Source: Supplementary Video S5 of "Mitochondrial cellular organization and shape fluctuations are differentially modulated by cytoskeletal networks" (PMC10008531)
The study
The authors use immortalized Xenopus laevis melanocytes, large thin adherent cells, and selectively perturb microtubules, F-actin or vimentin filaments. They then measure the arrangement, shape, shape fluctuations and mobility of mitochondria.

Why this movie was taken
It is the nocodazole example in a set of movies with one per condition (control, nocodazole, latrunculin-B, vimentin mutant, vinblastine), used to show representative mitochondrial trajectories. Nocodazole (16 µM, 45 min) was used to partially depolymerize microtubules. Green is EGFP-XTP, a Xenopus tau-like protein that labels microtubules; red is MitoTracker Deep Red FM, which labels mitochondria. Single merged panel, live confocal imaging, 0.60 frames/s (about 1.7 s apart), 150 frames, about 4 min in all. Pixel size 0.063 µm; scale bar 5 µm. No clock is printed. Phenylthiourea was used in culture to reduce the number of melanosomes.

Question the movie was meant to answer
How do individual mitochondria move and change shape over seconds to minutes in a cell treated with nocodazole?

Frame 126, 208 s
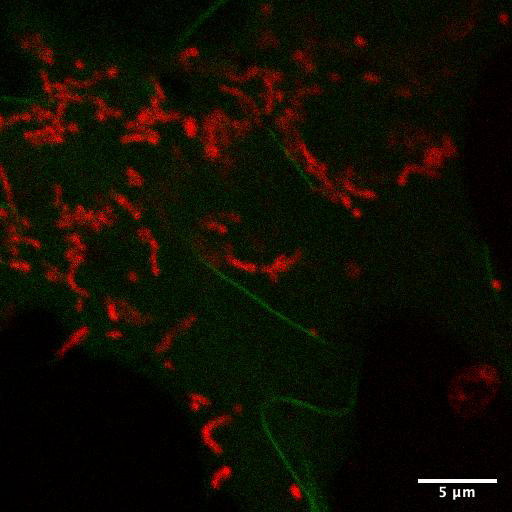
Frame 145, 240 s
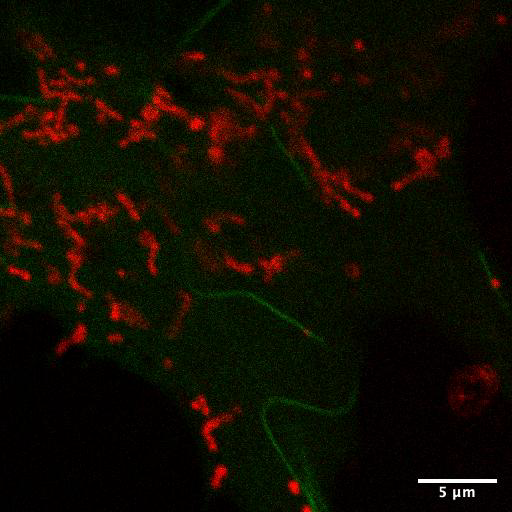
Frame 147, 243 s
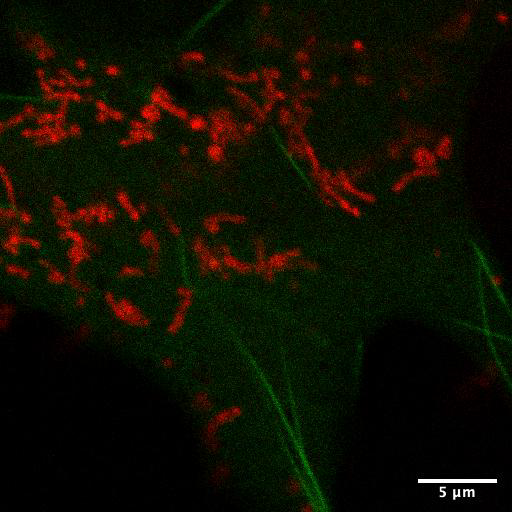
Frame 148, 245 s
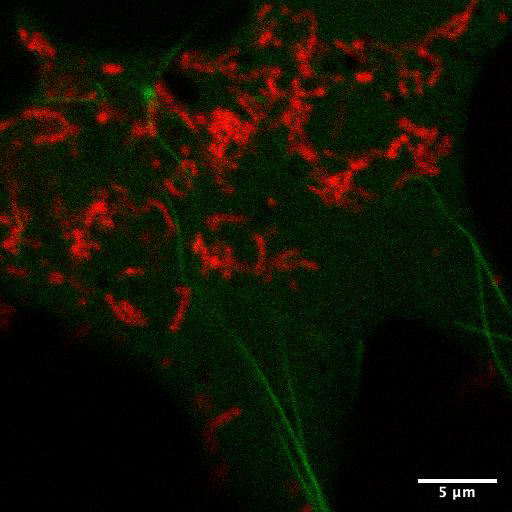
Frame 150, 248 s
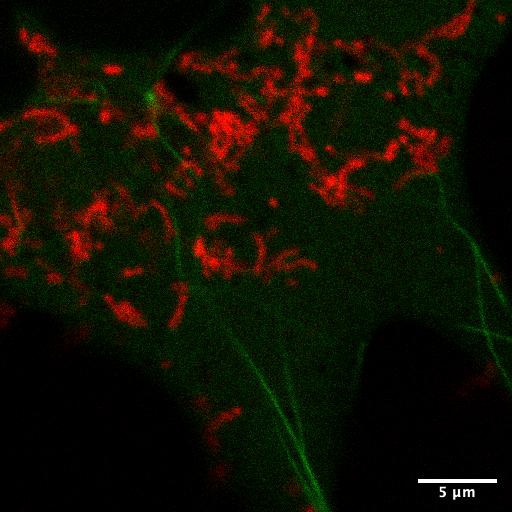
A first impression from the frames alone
A microtubule straight for over 200 s buckles about 2 µm sideways within about 20 s while its lower part stays put. Frames: the filament keeps an almost straight course from 0 to 208 s, kinks by 212 s, and by about 230 s the kink lies roughly 2 µm off the old line, with the lower part and its small mitochondrion nearly in place. Known: microtubules are too stiff for thermal motion to bend them this far over this length. Inference: a force switched on late, such as dynein pulling against a pinned segment, actomyosin contraction or a local flow. It matters because the study treats mitochondrial shape change as a readout of cytoskeletal forces, and here the force on a track is itself visible.

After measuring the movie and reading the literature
A straight microtubule suddenly kinks sideways
In one frog pigment cell with most microtubules removed, one microtubule that had stayed straight for over 200 seconds bent about 2 µm sideways within roughly 30 seconds while its surroundings barely moved, which resembles the already published bending of microtubules against a pinned point, although the cause was not tested here.

One surviving microtubule in one nocodazole-treated cell is almost straight for 207 s, never deviating more than 0.26 µm, and then bends sideways: 0.7 µm by frame 128, 1.75 µm by frame 135, about 2.1 µm by frame 144, a decelerating rise with a 10 s time constant. A corner of 50-60° forms. The lower part keeps its line within 0.1 µm, although a red dot on it slides about 0.4 µm. The observation is confirmed.

The field does not move with it: three landmarks shift at most 0.09 µm. The neighbouring mitochondrial chain does shift, by 0.25 µm. The focus jump comes afterwards, at frames 146-148. General flow or contraction is therefore unlikely, and drift is excluded.

The cause is untested. There is no z-series, no perturbation of motors, and no marker on the filament. About 2 µm of contour appears to be gained, mostly from the dim upper side, which suits a filament fed toward a pinned part, but could be length formerly tilted out of focus. When focus changes, a bundle becomes visible near the corner, and the corner had approached its position from 1.45 to about 0.1-0.25 µm. That suggests contact with another microtubule, but a random nearby point would come within 0.5 µm with 9-14% chance, and the late structure may include the bent filament itself. A blurred line matching the lower bundle existed in frames 1-50, clearly above null searches; after that it is marginal, and the upper bundle was not detected beforehand. Contact is thus plausible, not shown.

One of five other movies opened, control S2, holds a comparable event, in focus: one filament kinks from about 10° to 46° where another crosses it, then partly relaxes. It was found by eye, and the other four were only sampled, so frequency is unknown. It shows only that nocodazole is not required for a bend of this sort.

A mitochondrial end converges on the corner from 3.2 to about 1 µm, but was far away at onset.

The first reader's inference of a late active force is reasonable; no particular motor is supported. The paper does not report the event in the text read or the figures opened; its nocodazole example uses another part of this movie and ends earlier. It does treat lateral microtubule motion over 10-100 s as known in these cells. Dynein-dependent bending against transient pinning points on a similar timescale is published (PMC4790857). I rate this a single example of a known kind. A fast z-series with and without dynein inhibition or the tau-like label would separate pinning from capture and from tilt.

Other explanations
1. Capture or zippering onto a neighbouring microtubule, perhaps by the tau-like label: 18%. For: upper arm turns nearly parallel to the late bundle; decelerating approach. Against: not superposed; upper bundle not detected before. Untested.
2. A change in z (tilt, or slack leaving another plane): 12%. For: upper arm is dim and the true geometry is 3D; contour grows. Against: continuous in-plane travel, lower arm in focus, sharpness flat to frame 146. Cannot be excluded without z.
3. Motors on a mitochondrion pulling the filament: 8%. For: the end of a lower-left mitochondrion moves about 1.4 µm toward the same place; separation from the corner 3.2 to about 1 µm. Against: about 3 µm apart at onset.
4. Actomyosin contraction or local flow: 5%. For: adjacent mitochondrial chain shifts 0.25 µm left. Against: other landmarks at most 0.09 µm.
5. Thermal bending or end growth against the edge: 2%. One-way and large; lower tip does not advance.

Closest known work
PMC4790857 (opened, passages), Transient Pinning and Pulling: in LLC-PK1 cells, local bends form as one side of a microtubule is transported toward a stationary pinning point; a typical example forms and relaxes in about 25 s; fewer bends with dynein inhibition, no observable effect of myosin inhibition. Same: local bend, one stationary side, tens of seconds. Different: frog melanocyte, nocodazole, tau-like label; no marks to prove transport here. Left as new: one more example, with a possible (unproven) neighbouring microtubule at the corner.
PMC10008531 (source, opened): lateral microtubule motion and coupling to mitochondria; no such event found.
Not opened, abstracts only: PMC3187798, PMC4657045, PMC7759381, PMC11697242, PMC4962469.

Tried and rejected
Drift, repeated frames, bleaching and focus jump as causes in frames 126-145. Row-wise search for the blurred bundle found nothing before the event (signal 0.8-1.5 against 5.3 in focus); line filter with null searches found its lower part mainly in frames 1-50 and not its upper part. The change at frames 146-148 is a focal-plane change and was not counted as movement. My earlier stronger claim of a contact was lowered after the chance test gave 9-14% at 0.5 µm.

